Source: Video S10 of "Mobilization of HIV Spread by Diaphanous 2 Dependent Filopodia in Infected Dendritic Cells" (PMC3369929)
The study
The authors infect human monocyte-derived dendritic cells (DCs) with fluorescently tagged HIV and film them live with CD4 T cells from the same donor, to study how infected DCs and T cells interact and how newly made virus is passed on.

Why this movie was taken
It follows the positions of CD4 T cells around an infected DC. The virus is HIV-iGFP, with eGFP inserted in the Gag protein (green); a strongly green cell is an infected DC. Green is overlaid on transmitted light (DIC, grey). Numbered coloured dots and lines are T cell tracks added afterwards. By the general methods, DCs are used about four days after infection, mixed 1 DC to 3 T cells, and imaged from about 30 min after mixing, in a single focal plane with a 60x lens, so the bright cell body looks overexposed. Single panel; no printed clock or scale bar. The timing is unclear: the paper gives both about 3 min and 4 min 41 s.

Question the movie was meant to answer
How do individual CD4 T cells, at different positions around an infected DC, move over the recording?

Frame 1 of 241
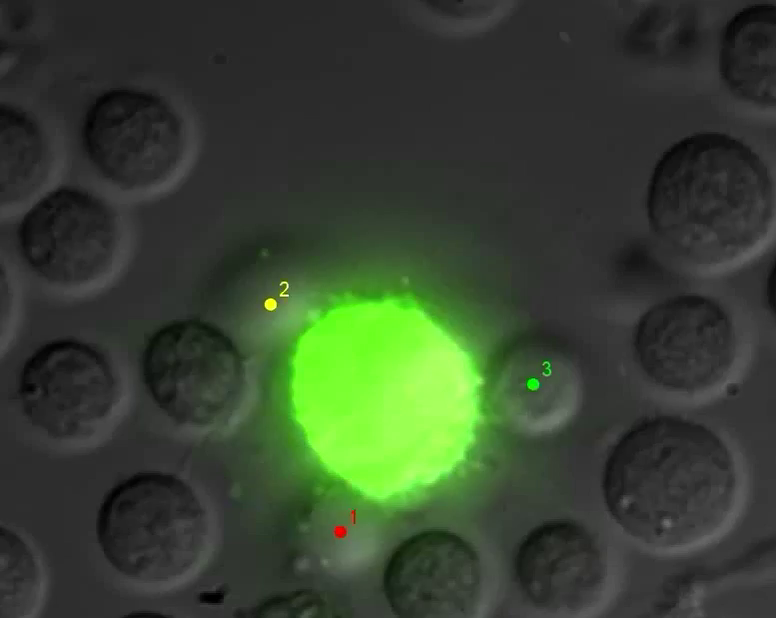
The system is an HIV-infected dendritic cell (DC) among CD4 T cells. DCs normally carry antigen and spread thin, actin-driven processes and veils that passing T cells scan, crawling over them and pausing when adhesion molecules and receptors engage. Infection can exploit this meeting: the DC makes Gag, which assembles mostly at the plasma membrane, and in other work new virions of productively infected DCs ride on long, Diaph2-dependent 'viral filopodia' (PMC4652184). The tracks ask whether nearby T cells wander freely, stay held, or move differently depending on where they sit.

Here the DC is strongly expressing Gag-iGFP, consistent with productive infection rather than a few captured virions, though overexposure hides where Gag lies inside it. Its margin is finely bumpy, and faint Gag-positive specks lie just beyond it. The authors follow such specks, in a second movie of this same field, as tips of viral filopodia, so that is their probable identity; most shafts are too thin to resolve. Tracked T cells 1, 2 and 3 surround the DC at or close to its edge. Cells 1 and 2 are blurred, so they probably sit at a different height, and contact cannot be judged in one plane. Most surrounding cells are round, without an obvious leading edge. No movement can be inferred yet.

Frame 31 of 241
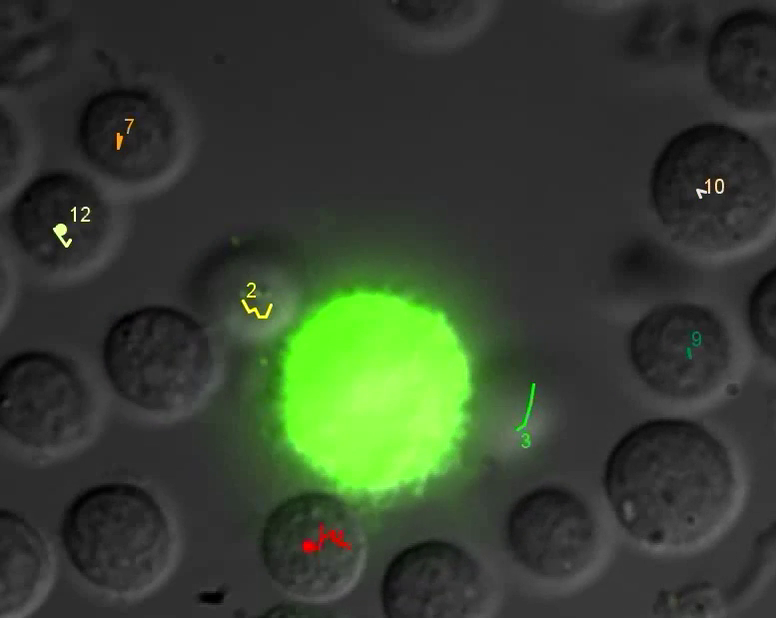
The T cells closest to the DC are shifting by up to roughly half a cell diameter without clearly joining or leaving it. Cell 3 slides along the DC's flank, mostly early, then slows and blurs. Cell 1 jitters back and forth, staying beside the DC's edge as it comes into focus, which supports the earlier idea that it lay at another height. Cell 2 takes a zigzag path slightly outward. Gag-positive specks, probably filopodial tips, flicker in and out beside all three, so loose tethering by the DC could keep them local; weak adhesion and scanning, or simple jostling, would look similar. Cells 7, 9, 10 and 12, farther off, only jitter, while several cells on cell 2's side of the DC, some untracked, edge outward.

One untracked cell there extends a thin process toward the DC, which shortens and disappears as the cell moves off, probably a trailing tether. The DC's pointed end rounds up and its spiky margin keeps changing, suggesting active cortical actin and filopodia. Faint Gag signal over cell 1 may be DC glow, so it does not show transfer.

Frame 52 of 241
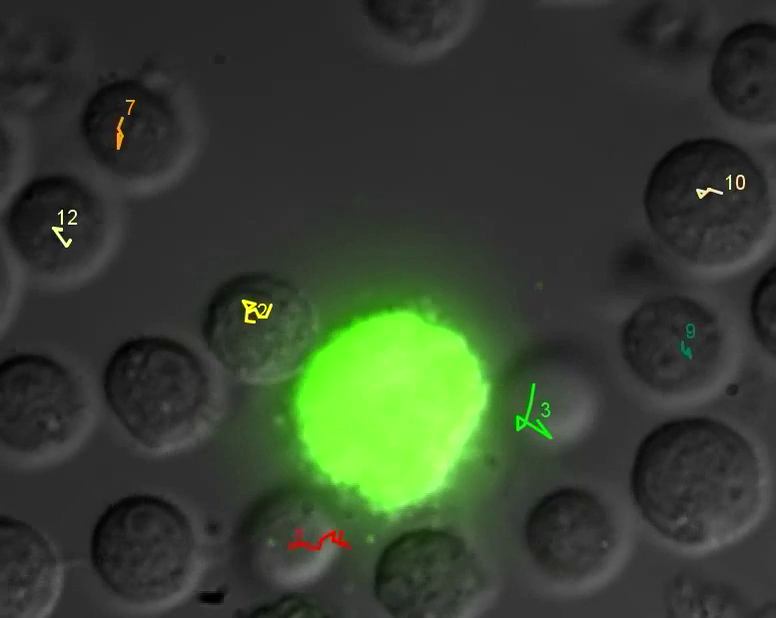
The T cells beside the DC stay loosely associated with it but move in three dimensions, each on its own course. Cell 3 moves outward into sharp focus, then blurs again and partly doubles back. Cell 2 sharpens and ends alongside the DC's edge, while cell 1, previously in focus, drifts sideways along the margin and blurs. Because neighbours change focus in opposite directions, stage drift alone cannot explain this; the cells are probably riding up and down the DC's flank, held by weak contacts or simply jostled. Distant cells 7, 9, 10 and 12 still only jitter.

The DC is active too: it shifts slightly toward cell 3's side, flattens that flank and tapers at its base, probably through cortical actin and myosin, so its own movement may carry neighbours. Gag-positive specks appear near cell 1; these are probably filopodial tips from the DC, which could tether the cell, but no shaft or lasting attachment is resolved. Faint signal over the untracked T cell nudging the DC's base may be glow or overlap in depth, so transfer is not shown.

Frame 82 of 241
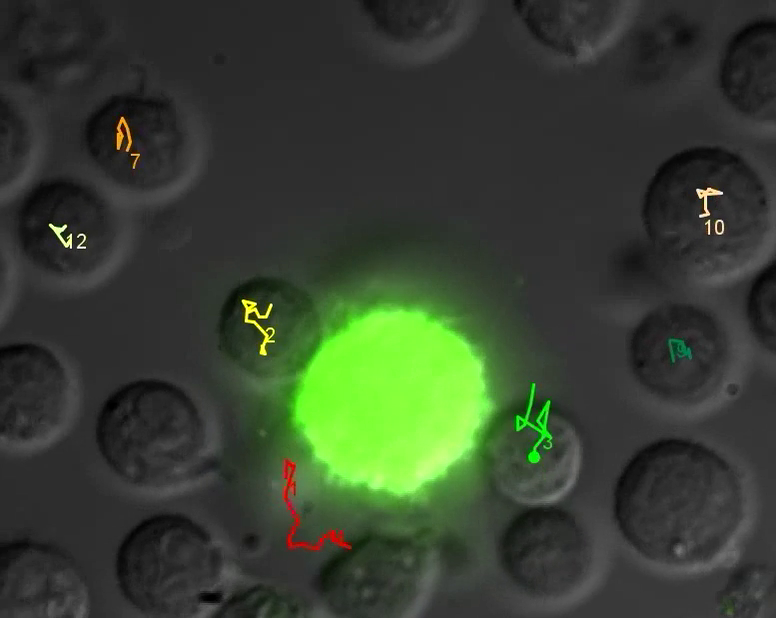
Cell 1 now makes the first large, directed move. It leaves its place near the DC's base and travels nearly one cell diameter up the flank toward cell 2, most of it within about ten frames, then stalls and turns back slightly. Its body blurs almost out of view, so it has probably changed height while following the DC's side. The DC hardly shifts meanwhile, which weakens the idea that it carries this neighbour. At about 1.2 s per frame the climb would be roughly 35 µm/min for an 8 µm cell, well above the average crawling of about 10 µm/min or more in lymph nodes (PMC4865483). Pulling by the DC's filopodia, or a push from the untracked cell at the base, which spreads and moves into the vacated space, is therefore as plausible as crawling.

Cell 3 slides the other way, toward the DC's base, and sharpens close to its edge. Cell 2 slips along the margin, then nearly stops. A pale, blurred body swells beyond the DC's upper margin and fades again, probably another cell or a DC veil passing at a different height. Cells 7, 9, 10 and 12 still jitter.

The DC's tapered base retracts and it rounds up, while fine spikes persist. Gag transfer is still not evident.

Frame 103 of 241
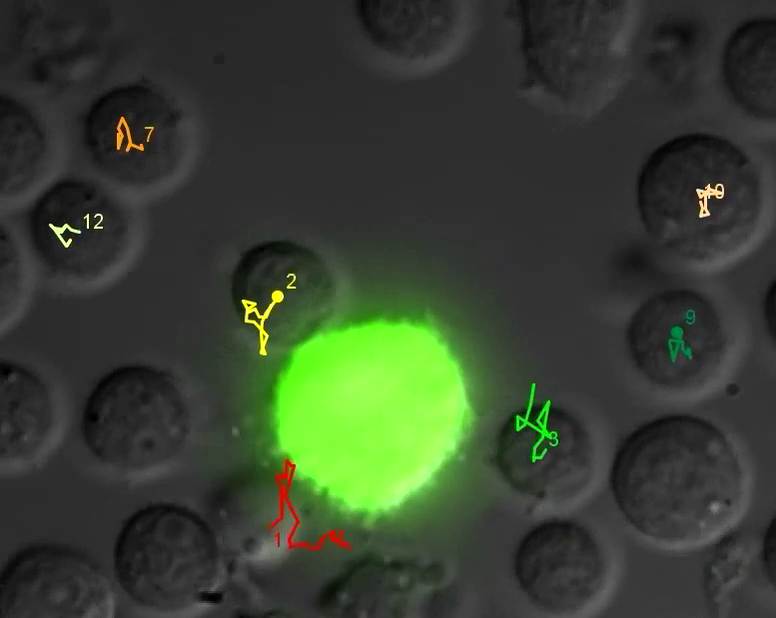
Cell 1 reverses its climb: after a brief hesitation it heads back toward the DC's base, mainly in the second half, on a line slightly outside its outward path. A reversal without release fits repeated local contact that forms and breaks, by scanning or by filopodial tethers. But the untracked base cell withdraws and blurs over the same interval, so relief from crowding could also let cell 1 fall back. Its body stays badly out of focus, so contact is uncertain.

Cell 2 creeps, then speeds up around the DC's upper shoulder, covering about half a cell diameter while staying beside the margin. Cell 3 barely moves, yet a gap opens because the DC shifts away from it and toward cell 1's side. Any adhesion there was evidently too weak to keep the bodies together, although a thin tether could go unseen.

The DC flattens beside cells 1 and 2, consistent with cortical remodelling. Far from it, an untracked Gag-negative cell throws out several stiff-looking processes and then a ragged, sheet-like edge without touching the DC body, so it is remodelling its cytoskeleton on its own. Cells 7, 9, 10 and 12 still jitter, and no T cell clearly gains Gag.

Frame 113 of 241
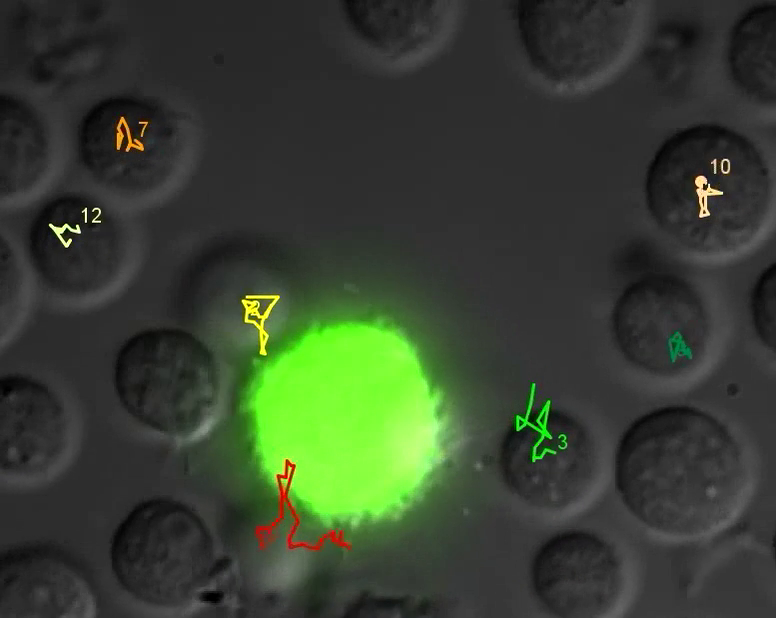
The DC and cell 2 now shift together, after an initial pause, away from cell 3. This revives the idea that the DC's own movement carries a neighbour. Cell 2 reverses its advance around the shoulder and retreats slightly farther than the DC travels, blurring as its height probably changes. Adhesion with continued crawling could explain this, but so could a push from the DC.

An untracked T cell on that flank moves the opposite way, toward the DC. It extends a point at the DC, then rounds up while still approaching, ending beside cell 2. Active, polarised crawling fits best, though traction through a brief contact could help.

Cell 3 hardly follows, so its gap widens. As it does, a thin straight filament becomes visible from the DC's margin, briefly spanning most of the gap to cell 3's edge before fading, with Gag-positive specks nearby. It is probably a DC filopodium or retraction fibre, stretched as the cells part; whether it was attached to cell 3 is not resolved, and it did not hold the two together. Cell 1 only jitters, out of focus, near the base. Distant cells shift slightly, and no T cell clearly gains Gag.

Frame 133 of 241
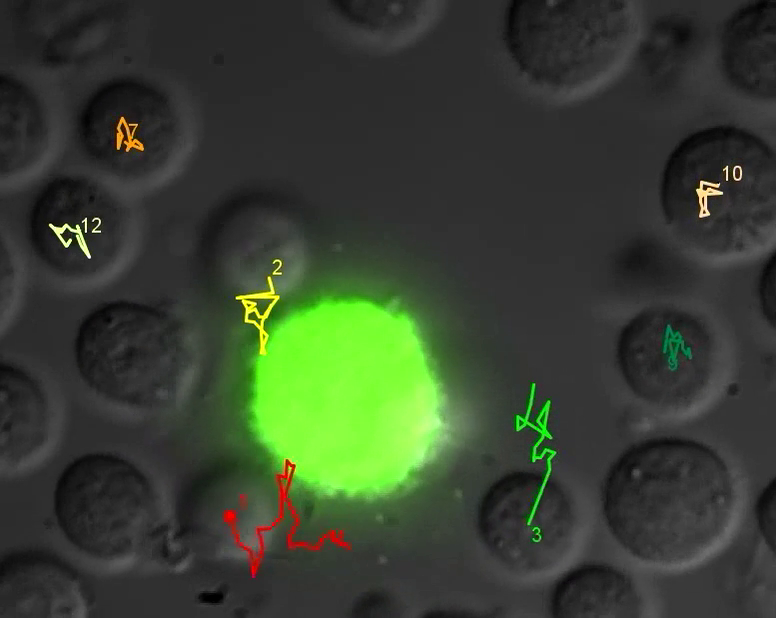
The ring of T cells loosens, with several cells leaving the DC's margin while others slip along it. The untracked cell that approached earlier extends thin processes, one toward cell 2 and the DC, then rounds up and backs off by nearly half its diameter. This looks like brief probing followed by retraction, not a stable synapse. A second untracked cell, outside the base, pushes a crumpled process up to cell 1's blurred edge, so T cells may also be touching one another here.

Cell 3, initially slow, makes its largest move, more than half a diameter away past the DC's base. A pale, blurred patch swells and fades in the gap without visibly holding it; it could be a DC veil or another cell at a different height. Cell 1 dips outward, then moves up beside the base and sharpens as the untracked cell there withdraws. Cell 2 rounds the shoulder mostly before the DC's late shift the same way, so being pushed by the DC explains this less well.

Active crawling is likely for the probing cell, but cell 9 and others shift alongside cell 3 while several on the opposite flank shift the other way, so crowding or fluid flow may contribute elsewhere. No T cell clearly gains Gag.

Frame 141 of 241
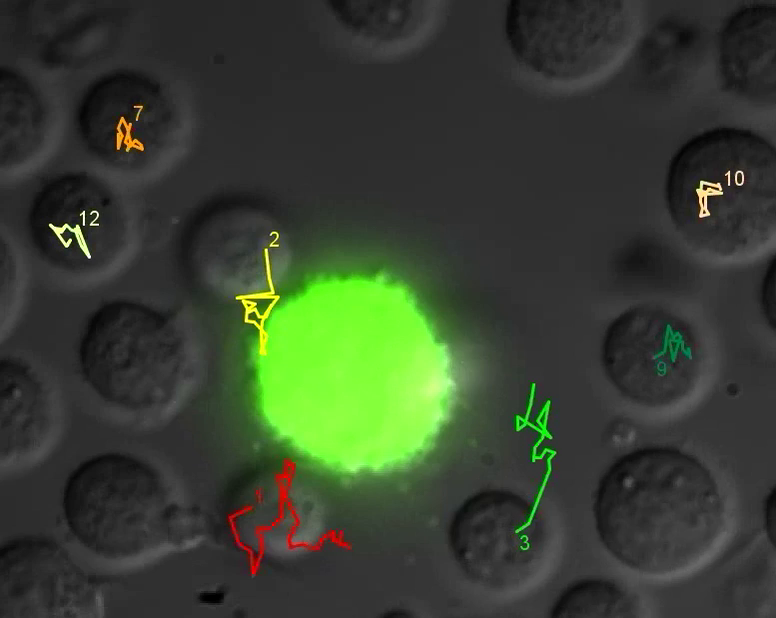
Cell 1 follows the DC's base rather than leaving it. It crosses about half its own diameter beneath the base, fairly steadily, while coming into better focus. The DC meanwhile shifts the opposite way, about an eighth of its width toward its upper shoulder, mostly early on. Being carried by the DC therefore explains cell 1 poorly; crawling, or moving into the space the DC vacates, fits better. The untracked cell outside the base keeps its crumpled process pointed at cell 1, and it lengthens as cell 1 moves off, which suggests a T cell–T cell tether, although overlap in depth could mimic one.

Cell 2 holds its place at first, then slips outward and sharpens as the DC moves up beside it. Weak adhesion or a push from the DC could each explain this.

Cell 3 turns from its retreat and drifts inward below the DC, but the DC's own shift keeps the gap about as wide. Cell 9 and its neighbour move the same way, so this need not be attraction to the DC.

The untracked cell that backed off briefly raises a thin point toward cell 2, probably actin-driven probing. The DC rounds its base and keeps its spikes. No T cell clearly gains Gag.

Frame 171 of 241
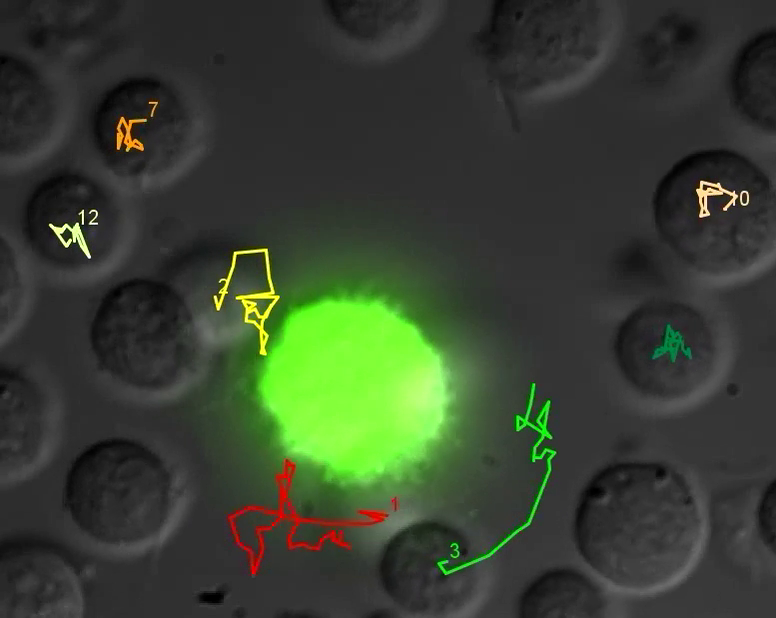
Cells 1 and 3 converge beneath the DC's base, then both slow beside each other. Cell 1 crosses roughly one of its own diameters, fastest midway, then stalls and turns back slightly while blurring in height. As it leaves, the process from the untracked cell behind it is drawn into a thin strand, which shortens and disappears just as cell 1 moves fastest. A breaking tether would explain both, though the attachment itself is not resolved. Cell 3 comes the other way by over half a diameter, then barely moves. Two cells running in opposite directions cannot both be carried by one flow or by the DC, so crawling, or pulling by separate processes, is the better explanation. Their stall may be mutual crowding rather than a stop signal from the DC.

Cell 2 moves outward, then back down the flank, blurring between the DC and an untracked T cell that edges toward it. This again fits loose scanning or squeezing.

The DC shifts briefly toward cell 9's side and returns, with spikes more prominent on its upper margin. The distant Gag-negative cell, which had rounded up, elongates again and extends a thin process without touching the DC body, so its polarisation does not require visible contact with it. No T cell clearly gains Gag.

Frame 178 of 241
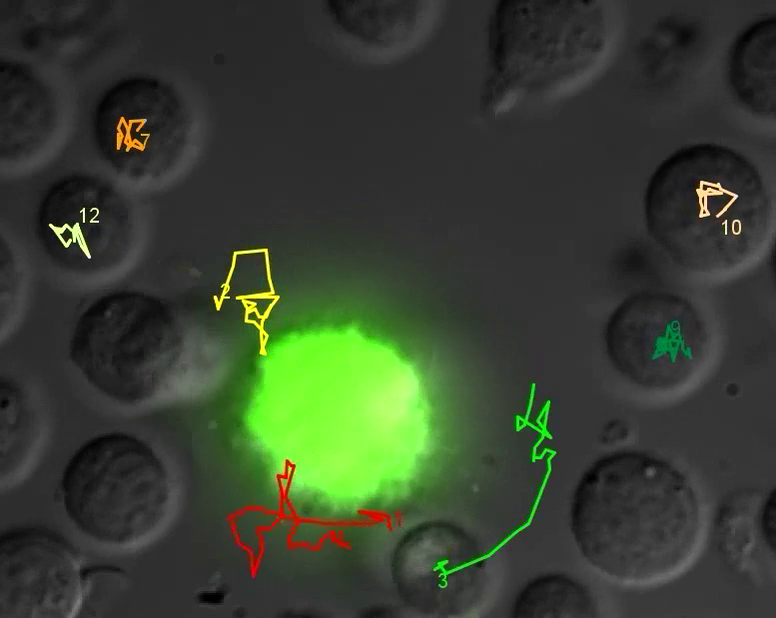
The DC now moves toward T cells 1 and 3, rather than they toward it. In two steps, mid-interval and at the end, it shifts about one-sixth of its width toward its base and slightly toward cell 2's flank, closing much of the gap to cell 3. Cells 1 and 3 move only a little, so proximity here depends on the DC's motion as well as T cell movement. Its upper margin also looks smoother, though cell 3's brighter interior and similar changes in distant cells suggest a focal shift.

The untracked T cell beside cell 2 backs outward while a pale, blurred body becomes clearer between it and the DC. This body continues from where cell 2 was last blurred, so it is probably cell 2 at another height, sliding down the flank ahead of its track, although the neighbour's own lamella could add to it. The distant elongated cell's thin process shortens and broadens into a tapered end, probably cytoskeletal remodelling independent of DC contact. Cells 9 and 10 shift slightly opposite to cell 12, which argues against uniform flow. No T cell clearly gains Gag.

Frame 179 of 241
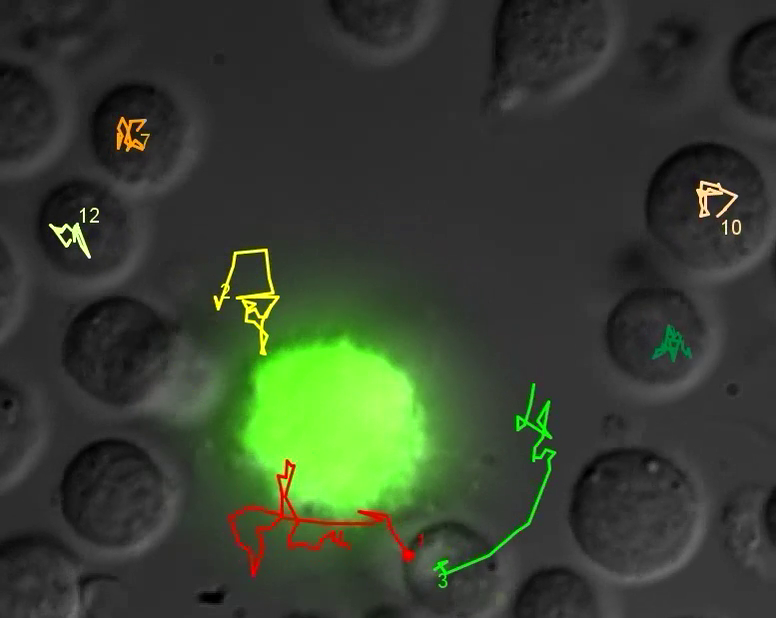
Cell 1's track steps outward from the DC's base to cell 3's edge, by roughly a third to half of a cell diameter. A pale blur already lay beside that point just before, with no body seen jumping across, so the step is probably a late update of an out-of-focus cell rather than a sudden release from the DC. The blur adjoins cell 3, but a T cell–T cell contact cannot be judged when one partner is at another height.

The DC meanwhile edges farther toward its base, by about one-twentieth of its width, while cell 3 shifts slightly sideways, away from cell 1's side. A gentle push is possible, but independent movement would look the same. The untracked T cell beside cell 2 retreats farther outward, and the pale body, probably cell 2, stays between it and the DC. Distant cells shift only slightly, and no T cell clearly gains Gag.

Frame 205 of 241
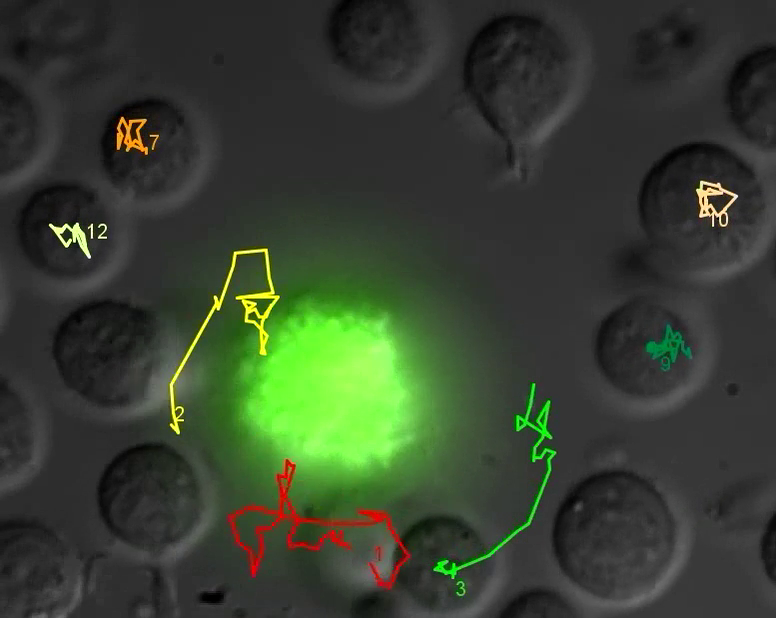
The DC now pulls away from cells 1 and 3. It hovers near its base at first, then shifts by about a fifth of its width toward its upper shoulder, almost all in the last few frames. It dims, looks smaller and bristles with blurred spikes while many neighbours stay in focus, so it has probably lifted or tilted; such an abrupt move is fast for crawling. Just before, thin straight Gag-bearing strands stretch from its flank above cell 3, probably long filopodia. Cell 1 does not follow: its body comes into better focus from beneath the DC's base, then blurs again and stays beside cell 3 as the gap opens, so any tether was too weak to hold it.

Cell 2's track jumps onto the pale body on the DC's flank, then follows it slowly toward the base. This is a late track update and agrees with that body being cell 2 at another height.

An untracked cell near the base moves a third of its diameter toward the DC, trailing a thin process, probably by crawling. The distant polarised cell lengthens its process, then shortens and frays it as its body follows. No T cell clearly gains Gag.

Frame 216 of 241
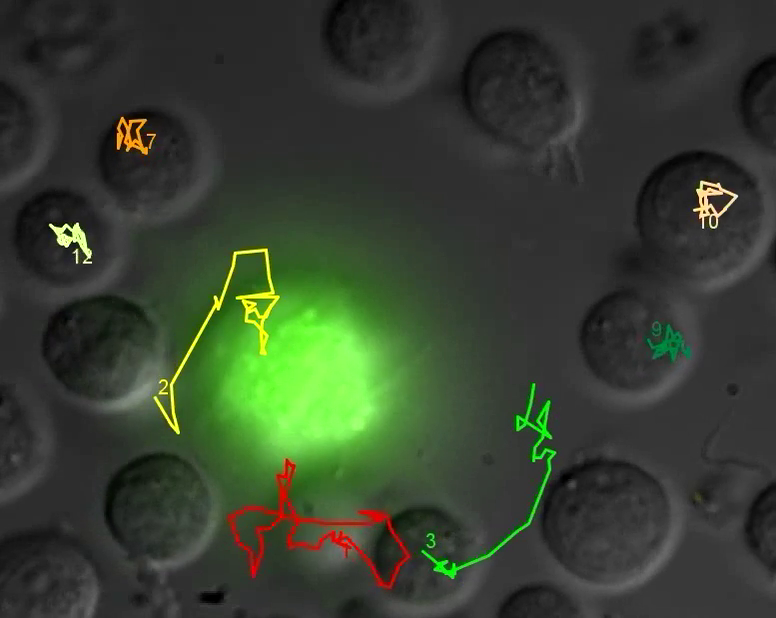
The DC moves into the space beside cell 2, shifting about one-fifth of its width, mostly early, then nearly stalling. Its margin stays blurred and faint straight filaments appear on the side it is leaving. Filopodia or retraction fibres trailing behind would fit, although the blur shows that height is changing too and could itself reveal them.

Cell 2's track steps outward ahead of the DC, and its pale body now merges with the DC-facing rim of the untracked T cell there, which briefly points toward the DC. Cell 2 is probably squeezed between the two at another height, though the neighbour's own edge may add to the pale area.

Cell 1's large step back toward the DC's base is mostly a track correction: its pale body drifts only slightly, beside cell 3. Cell 3 shifts about a fifth of its diameter the same way as the DC, late and without touching it. The distant polarised cell rounds up and moves toward its process, which splits into short fibres. Faint Gag-positive specks, probably filopodial tips, come and go outside the DC, but no T cell clearly gains Gag.

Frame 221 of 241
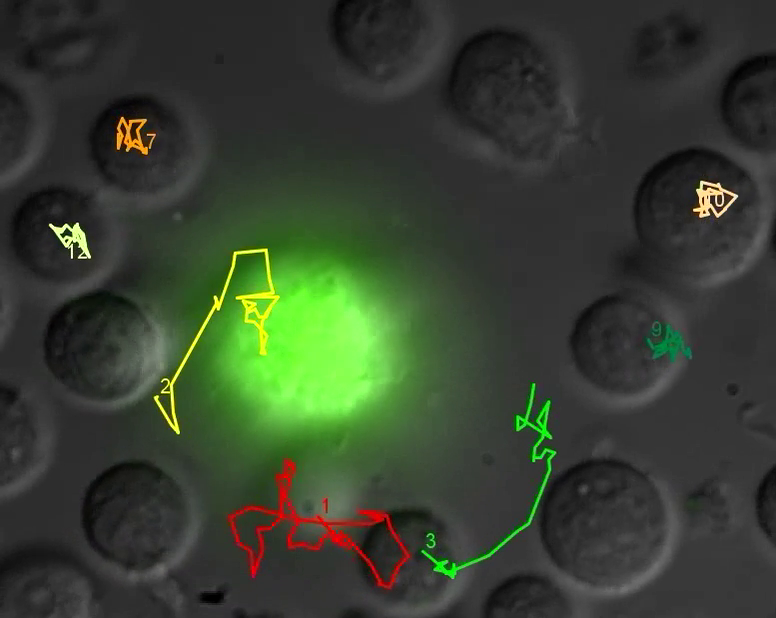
The DC now climbs toward its upper shoulder by about a sixth of its width, in small, fairly steady steps, opening a gap at its base. Its spiky margin keeps changing, the straight filaments beside it fade, and a faint fibre appears behind it. This fits movement with filopodia or retraction fibres trailing, although height may also be changing.

Cell 1's pale, blurred body edges after the DC, unlike when it stayed behind earlier, and its track updates midway. Weak tethering, crawling or entry into the vacated space could each explain this, and contact remains unresolved. Cell 2's track point stands still, but the pale patch that marks cell 2 slides up the untracked neighbour's DC-facing side, the same way as the DC. Cell 2 is therefore probably moving with the DC, out of focus, ahead of its track.

Cell 3 shifts slightly sideways, and the untracked cell near the base retreats about a fifth of its diameter. Cell 9 drifts the same way, so flow may contribute. The distant polarised cell's fibres blur and fade as its body broadens, through cytoskeletal remodelling or a focal change. No T cell clearly gains Gag.

